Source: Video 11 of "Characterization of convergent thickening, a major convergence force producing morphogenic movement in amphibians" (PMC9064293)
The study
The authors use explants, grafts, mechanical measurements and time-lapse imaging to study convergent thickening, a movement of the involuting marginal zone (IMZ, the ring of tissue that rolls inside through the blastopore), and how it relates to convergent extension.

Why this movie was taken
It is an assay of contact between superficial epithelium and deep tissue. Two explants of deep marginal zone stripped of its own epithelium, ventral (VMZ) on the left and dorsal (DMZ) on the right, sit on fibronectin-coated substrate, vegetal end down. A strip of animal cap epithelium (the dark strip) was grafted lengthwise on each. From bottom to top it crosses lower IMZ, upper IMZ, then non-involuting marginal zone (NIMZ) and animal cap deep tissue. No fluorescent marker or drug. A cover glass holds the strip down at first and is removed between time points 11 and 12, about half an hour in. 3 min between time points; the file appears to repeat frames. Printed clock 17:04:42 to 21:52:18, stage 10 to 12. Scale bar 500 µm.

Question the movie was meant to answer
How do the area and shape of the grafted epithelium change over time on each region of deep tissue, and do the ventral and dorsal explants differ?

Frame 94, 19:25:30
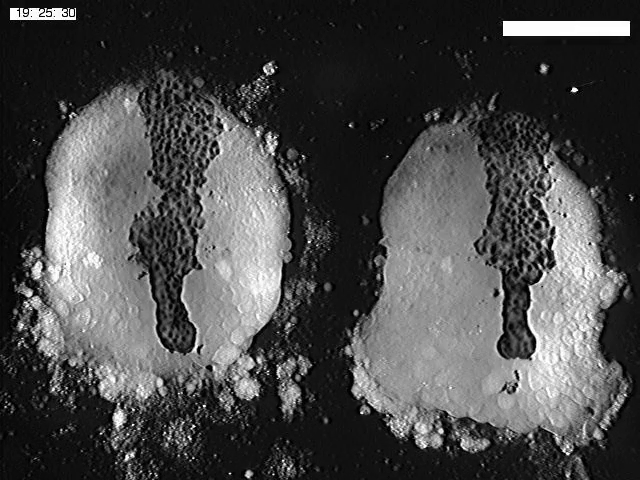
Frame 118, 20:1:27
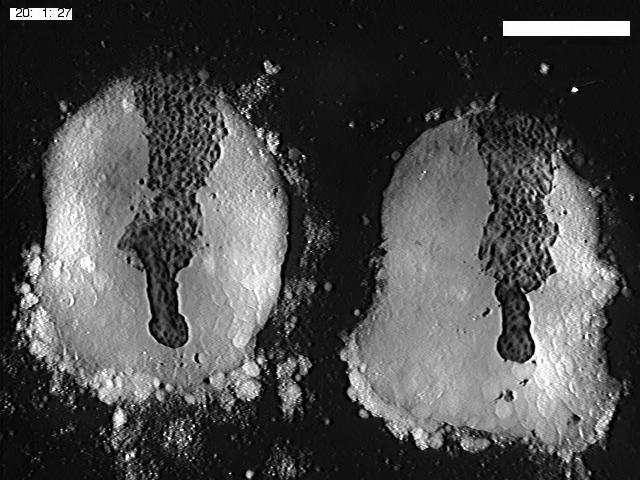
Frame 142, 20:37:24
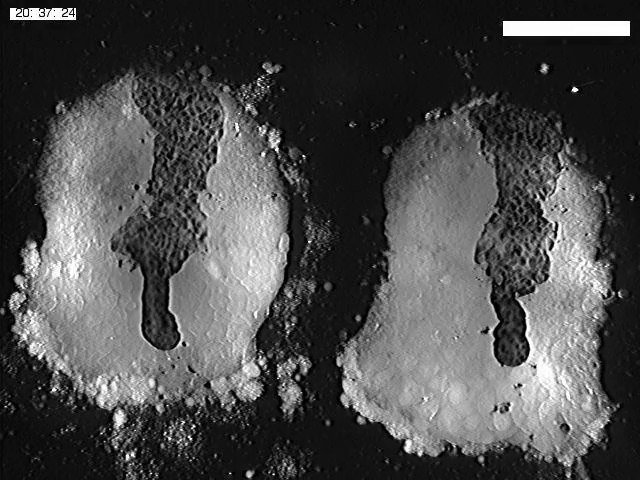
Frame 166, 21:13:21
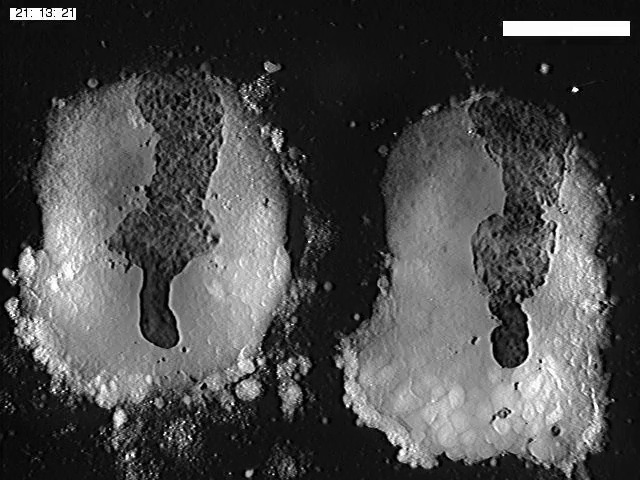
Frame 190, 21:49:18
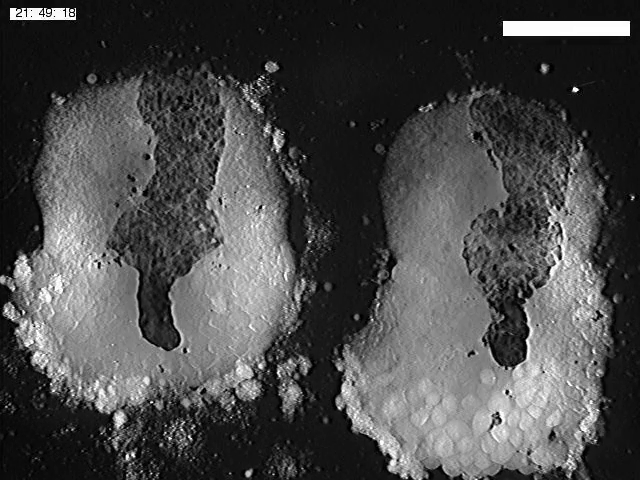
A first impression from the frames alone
The neck shortens, tilts and kinks, so a passive tether may not be what holds the bulb. Seen: the vegetal edge of the broad sheet advances toward a tip that moves only about 30 µm. The neck shortens, leans (about frames 126-137), becomes notched on one side and forms a bead pressed against the bulb (frames 142-166). Inference: a passive elastic tether holding the bulb against vegetal flow should stay straight and taut or lengthen. Kinking and shortening suggest slack or compression, or active contraction or surface-tension beading in the neck. The bulb could then stay put because it is nearly unattached and squeezed, or because it grips something that moves little. This challenges my summary, which had the bulb held by the sheet animal to it.

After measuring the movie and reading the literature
Grafted skin's stalk folds against a slow bulb
In one dorsal frog explant, the thin stalk of grafted skin moves down toward a slow-moving bulb at its end, shortens and folds just above it, so a taut passive stalk is an unlikely picture for this period; whether the stalk is squeezed or contracts is untested.

The first reader saw the dorsal neck shorten, lean and kink against a slow bulb. That is there, in one of one dorsal graft. Pigment marks in the upper neck move about 65 µm vegetally in frames 94-174 and marks in the bulb about 20 µm, for three template sizes. The neck shortens to 0.77 of its length. A notch opens on the left and a bead forms against the bulb with a seam between. Frame repeats, drift and focus do not explain it.

Where it shortens is less certain. Most of the loss is near the bulb by medians, and 5 of 7 usable marker columns shorten there, but 2 of 7 lengthen, and the same short-distance measure is noisy on the ventral graft. The sideways bow is also smaller than it first looks: up to 40 µm when the sheet is included, 14-21 µm within the neck, against at most 9 µm ventrally.

Earlier, in frames 40-70, the whole strip contracts and its end is hauled up to 145 µm animally. Later the upper neck reverses and closes on the bulb. Ventrally the sheet base does not advance, and the neck keeps its length (1.05).

The best reading is that the dorsal neck is squeezed between a descending sheet base and a lagging bulb. Dorsal deep tissue to the right of the upper neck descends faster than the neck in all 29 usable seeds. But ventral deep tissue also descends, by about 55 µm in nearly all usable seeds, without folding its neck. Flow alone is therefore not enough; the advance of the sheet base seems to matter. The paper shows naked dorsal IMZ reversing at Stage 10.5, ventral not, and the timing fits; the link is inferred.

The challenge to a taut passive tether is thus supported for this period and this graft. What holds the bulb is not settled: tissue on its right is almost still, tissue on its left slides past. Active contraction or self-adhesion at the hinge would also shorten the neck and cannot be excluded without cutting it or imaging actomyosin and depth.

The paper reports retraction, self-adhesion and detachment, and prints a late still with the notched neck without comment. Compression-driven buckling is known elsewhere. The other two movies opened have no such neck. This is a real, modest detail from a single graft.

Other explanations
1. Active contraction or basal self-adhesion at the hinge, about 25%. For: the paper reports both for this epithelium; hinge shortens, neck thickens. Against: bulb moves vegetally, not toward the neck; ventral neck does neither. Not excluded: a contracting hinge could also shorten under tension.
2. Surface-tension beading, about 5%. Against: minimum width rises 94→118 µm; notch one-sided.
3. Lateral shear (contributor): sheet base moves 23 µm left by frame 110, bulb about 57 µm left by 174. It explains the tilt and much of the large bow figure (40 falls to 14-21 µm inside the neck), not the whole-neck shortening.
4. Out-of-plane folding or tracking error, about 10% as the full account: short-pair ratios scatter widely on both grafts. The 65 against 20 µm difference is stable.
5. Bulb nearly unattached and squeezed: supported on the left and below (deep tissue slides past), not on the right. Grip on slow tissue: supported only on the right. Undecided.

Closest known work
Nearest: PMC9064293 (source, opened). Same movie; reports retraction, self-adhesion, detachment, and separately the dorsal IMZ reversal at Stage 10.5. Left as new: the later shortening and folding of the dorsal strand with the bulb lagging, and its absence ventrally.
PMC12448319 (opened): buckling of cell surfaces in Xenopus gastrula; cell scale, no graft.
PMC9187723 (opened): epithelial buckling in Drosophila, driven by the sheet's own actomyosin.
PMC11175506 (opened): tension-to-buckling transition in Drosophila histoblasts, tested by laser dissection; same idea, junction scale, growth-driven.
Luu et al. 2011: cited in PMC12448319 and the source, not opened.

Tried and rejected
Outline neck length: unstable base. Unchecked deep tracks on the left, NCC 0.2-0.6: dropped. Bow of 39 µm as neck buckling: reduced to 14-21 µm once the base is taken inside the neck. Claim that the bulb moves with its neighbours: withdrawn, true only on the right. Deep flow as sufficient cause: rejected by the ventral graft. Clean halving of the hinge: softened, 5 of 7 columns. Beading: waist widens. Videos 12 and 9: no comparable neck.

